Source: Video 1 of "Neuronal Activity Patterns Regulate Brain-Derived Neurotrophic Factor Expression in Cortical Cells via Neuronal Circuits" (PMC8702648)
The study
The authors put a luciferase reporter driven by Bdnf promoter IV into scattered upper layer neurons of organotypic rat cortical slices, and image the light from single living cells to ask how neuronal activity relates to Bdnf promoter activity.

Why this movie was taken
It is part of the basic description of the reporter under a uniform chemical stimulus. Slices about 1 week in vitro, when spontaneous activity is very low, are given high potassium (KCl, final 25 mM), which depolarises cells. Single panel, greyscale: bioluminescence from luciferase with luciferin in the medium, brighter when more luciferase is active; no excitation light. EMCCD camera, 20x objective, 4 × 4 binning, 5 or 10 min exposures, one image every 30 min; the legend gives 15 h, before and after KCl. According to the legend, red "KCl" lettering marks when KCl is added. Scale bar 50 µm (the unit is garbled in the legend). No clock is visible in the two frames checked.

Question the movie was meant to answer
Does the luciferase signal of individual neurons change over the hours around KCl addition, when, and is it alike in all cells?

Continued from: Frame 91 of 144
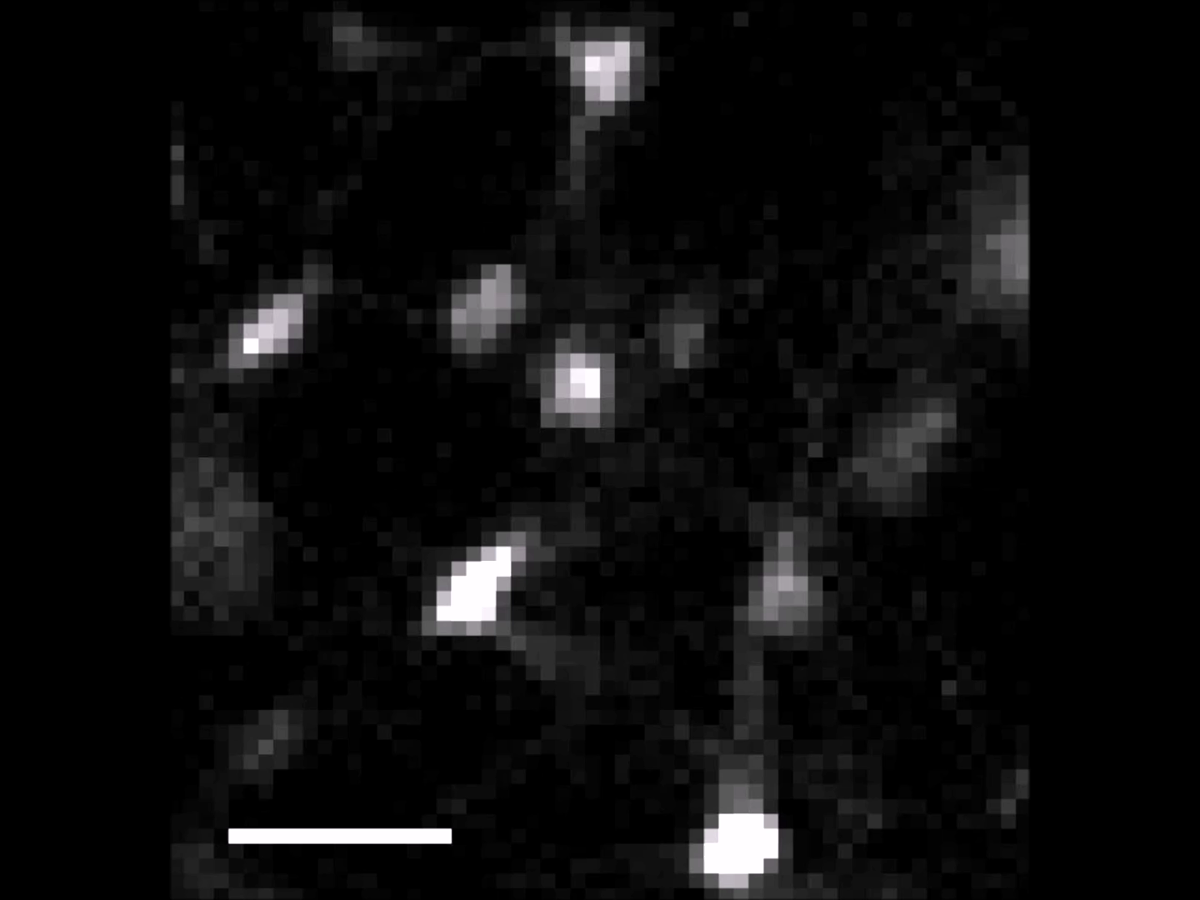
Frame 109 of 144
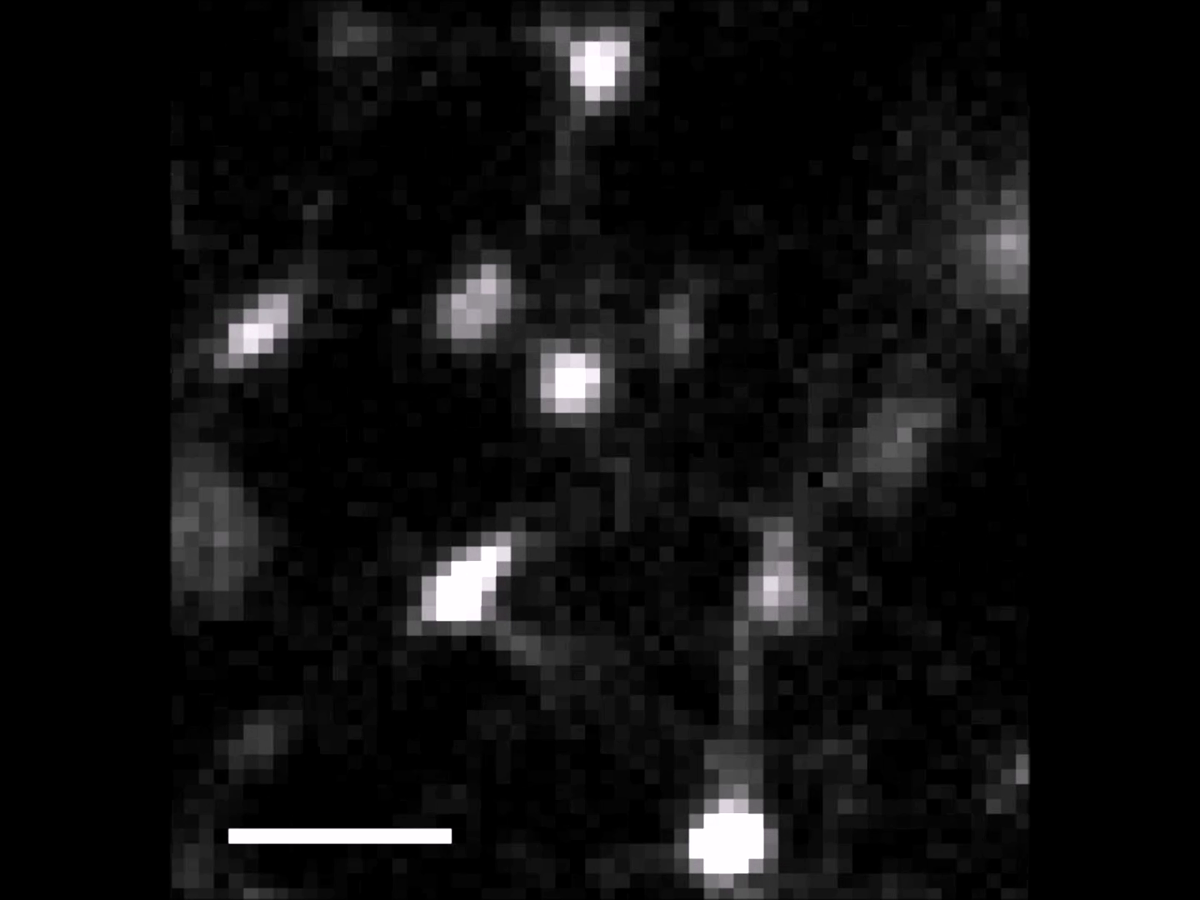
About 9 h after the KCl mark, the neurons are moving from a shared rise toward cell-specific plateaus. The central neuron still adds luciferase, its display-white core spreading through most of the soma, and the uppermost cell reaches white late in the interval; each gains nearly a fifth. The neuron adjoining the central one rises about as much. The late neuron above the lower-edge cell also gains, although its narrower soma in the latest exposure suggests that sharper focus contributes.

The thin far-side neuron and the second-brightest baseline one, however, gain only in the first exposure and then vary no more than flicker, and the small cell beside the central one remains roughly flat. In these cells, luciferase loss has probably caught up with synthesis, through waning calcium signalling or promoter activity, or simply because steady transcription has reached balance. A plateau therefore need not mean that the promoter has switched off. The two leaders remain saturated, so their course is hidden.

The processes from the uppermost, lower-middle and lower-edge cells persist, supporting luciferase in their neurites. No cell shows a clear decline, so the reporter response is long-lasting.

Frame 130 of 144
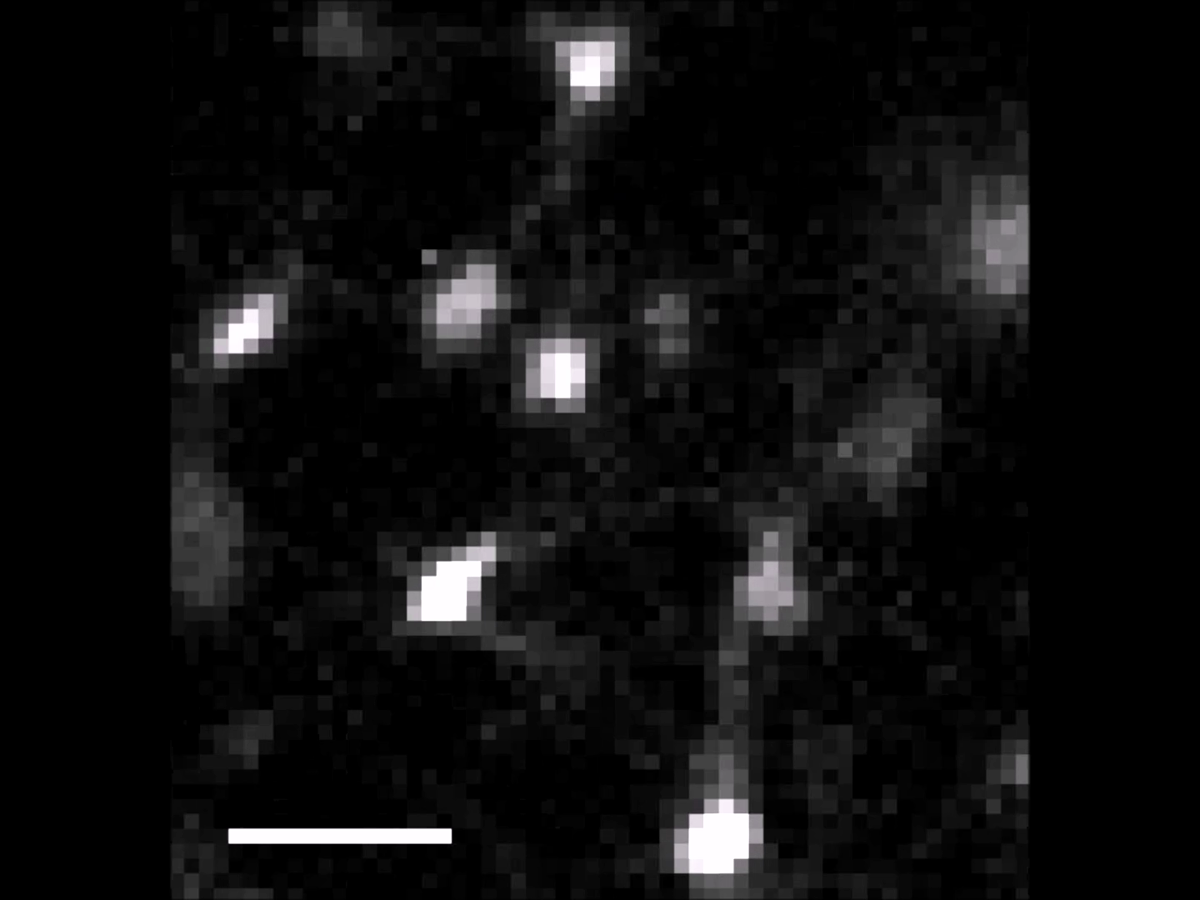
About 11.5 h after the KCl mark, the neurons have largely stopped brightening, and the plateau first seen in a few cells now extends to most, with some beginning to slip. The uppermost and thin far-side neurons end about a tenth dimmer, and the central one a few percent. The second-brightest baseline neuron and the late one above the lower-edge cell stay level within flicker. The neuron adjoining the central one is the exception, still gaining about a tenth. A shared fall in luciferin would not easily leave that cell rising, so the courses are probably cell-specific, although uneven focus could contribute. The two leaders remain too saturated to judge.

In human cells with protein synthesis blocked, firefly luciferase light halved in about 2 h at high luciferin but only in about two days at low luciferin (PMC5117186). Level light may therefore mean that these neurons still make enzyme about as fast as they lose it, from continuing promoter IV transcription or persistent mRNA, or that long-lived enzyme remains after synthesis has slowed. The movie alone cannot choose. The long processes of the uppermost and lower-edge neurons remain lit, so their neurites retain luciferase. The weakest sources dim slightly, but drift of the slice could explain that.

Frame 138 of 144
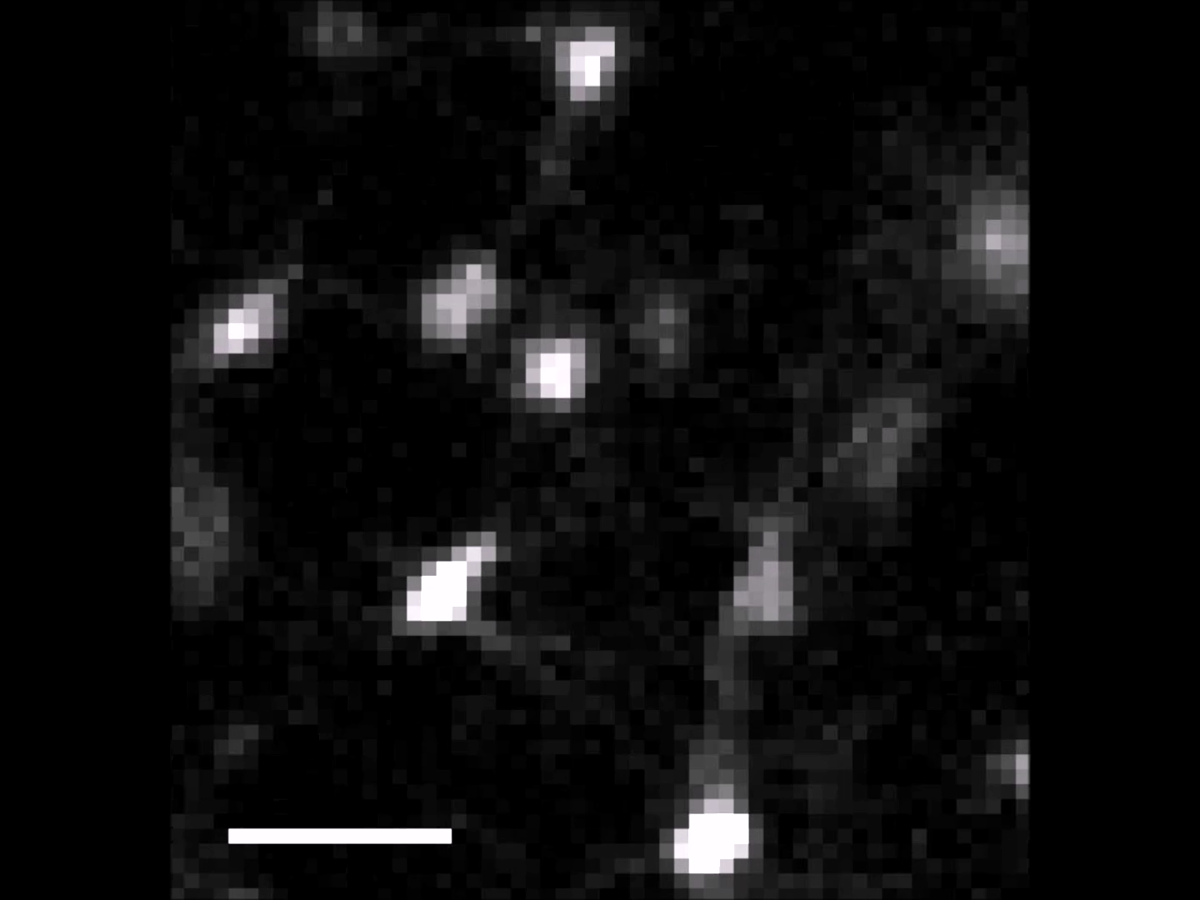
About 12.5 h after the KCl mark, the neurons still hold most of the luciferase they built up, but the plateau is tilting slowly downward in some of them. The uppermost and central neurons lose a further few percent, leaving each roughly an eighth below its level about three hours earlier, a gradual fall larger than their flicker. The thin far-side neuron is also dimmer, though blurred, and the late neuron above the lower-edge cell fades slightly at its core. The second-brightest baseline neuron loses part of its display-white core but little of its total light. The neuron adjoining the central one holds its level, so the change is not uniform, and the two leaders remain too saturated to judge.

Promoter IV output has probably slipped below luciferase loss in the fading cells as calcium signalling adapts to steady depolarisation. Slow focus drift or cell health could do the same, and the uneven pattern makes falling luciferin alone less likely. The fall is so gradual that synthesis may be continuing or the enzyme may simply be stable. The processes of the uppermost and lower-edge neurons remain lit while the lower-middle one's weakens, with no abrupt loss of cells.

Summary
Scattered upper-layer neurons report Bdnf promoter IV activity as luciferase light. In other cortical neurons, depolarisation admits calcium, which signals to the nucleus and activates this promoter; blocking L-type channels abolished the KCl-induced exon IV mRNA (PMC3235121). Light should lag because luciferase must be transcribed and translated, and it persists until the enzyme is lost.

For roughly the first 2.5 h the neurons glowed faintly and unequally, some drifting upward. They dimmed together in the exposure before the KCl mark (about 3.5 h), as the tissue shifted by about 10 µm, and were nearly dark around it. About 1 h after the mark the tissue slid back and most clear cells returned to about baseline or less. From about 1.5 h several exceeded baseline, then brightened far beyond it through about 5 h, while weaker or previously undetectable neurons joined. From 7 to 9 h their courses diverged, and light strengthened in their neurites. By about 11.5 h most unsaturated neurons had reached a plateau. By about 12.5 h the uppermost and central neurons had slipped by roughly an eighth, while another held steady. These times count exposures at one per 30 min, which gives about 16 h in all; if the legend's 15 h is exact, they shrink slightly.

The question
Yes, the neurons' signal changes. It is low at baseline (frame 1), almost absent around KCl (frame 31), above baseline in several cells by about 1.5 h later (frame 44), and much stronger for hours afterwards (frames 74 to 109), before mostly levelling off and in some cells slowly falling (frames 130 and 138). The direction of the rise is shared by nearly all clear neurons, but lag, rate and late course differ.

The movie answers whether and when clearly, but whether the cells are alike only partly. The brightest somata saturate the display, the faintest light is cut to black, which makes fold changes unreliable, and focus and depth vary. The early dip blurs the exact onset, and without an untreated slice KCl is the likely, but not proven, cause.

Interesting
Neurons dimmed together just before the KCl mark, too fast for ordinary luciferase decay, and recovered when the tissue returned to its place. Because movement and dimming began and ended together, lost focus or a temperature change from handling fits best, though a fall in luciferin, oxygen or ATP is possible. I am confident of the dip and the movement but not of the cause. Adding vehicle alone, with a constitutive luciferase of another colour in the same cells, would separate these.

Baseline light did not reliably predict response. The lower-edge and central neurons began weak yet reached display white, and the uppermost one was undetectable in frame 1. Cells may differ in calcium entry, reporter copies or signalling to the promoter. I am moderately sure, since focus contributes. Unsaturated data normalised to a constitutive reporter, with calcium imaging, would test it.

Most of the light persisted about 12 h after KCl. Promoter IV may stay active under steady depolarisation, stable mRNA may sustain synthesis, or the enzyme may simply last: its half-life in other cells ranged from about 2 h to 2 days with luciferin dose (PMC5117186). I am fairly sure of the persistence and of the uneven late slip, but not of the mechanism. Blocking transcription or L-type channels during the plateau, or using a destabilised luciferase, would distinguish them.

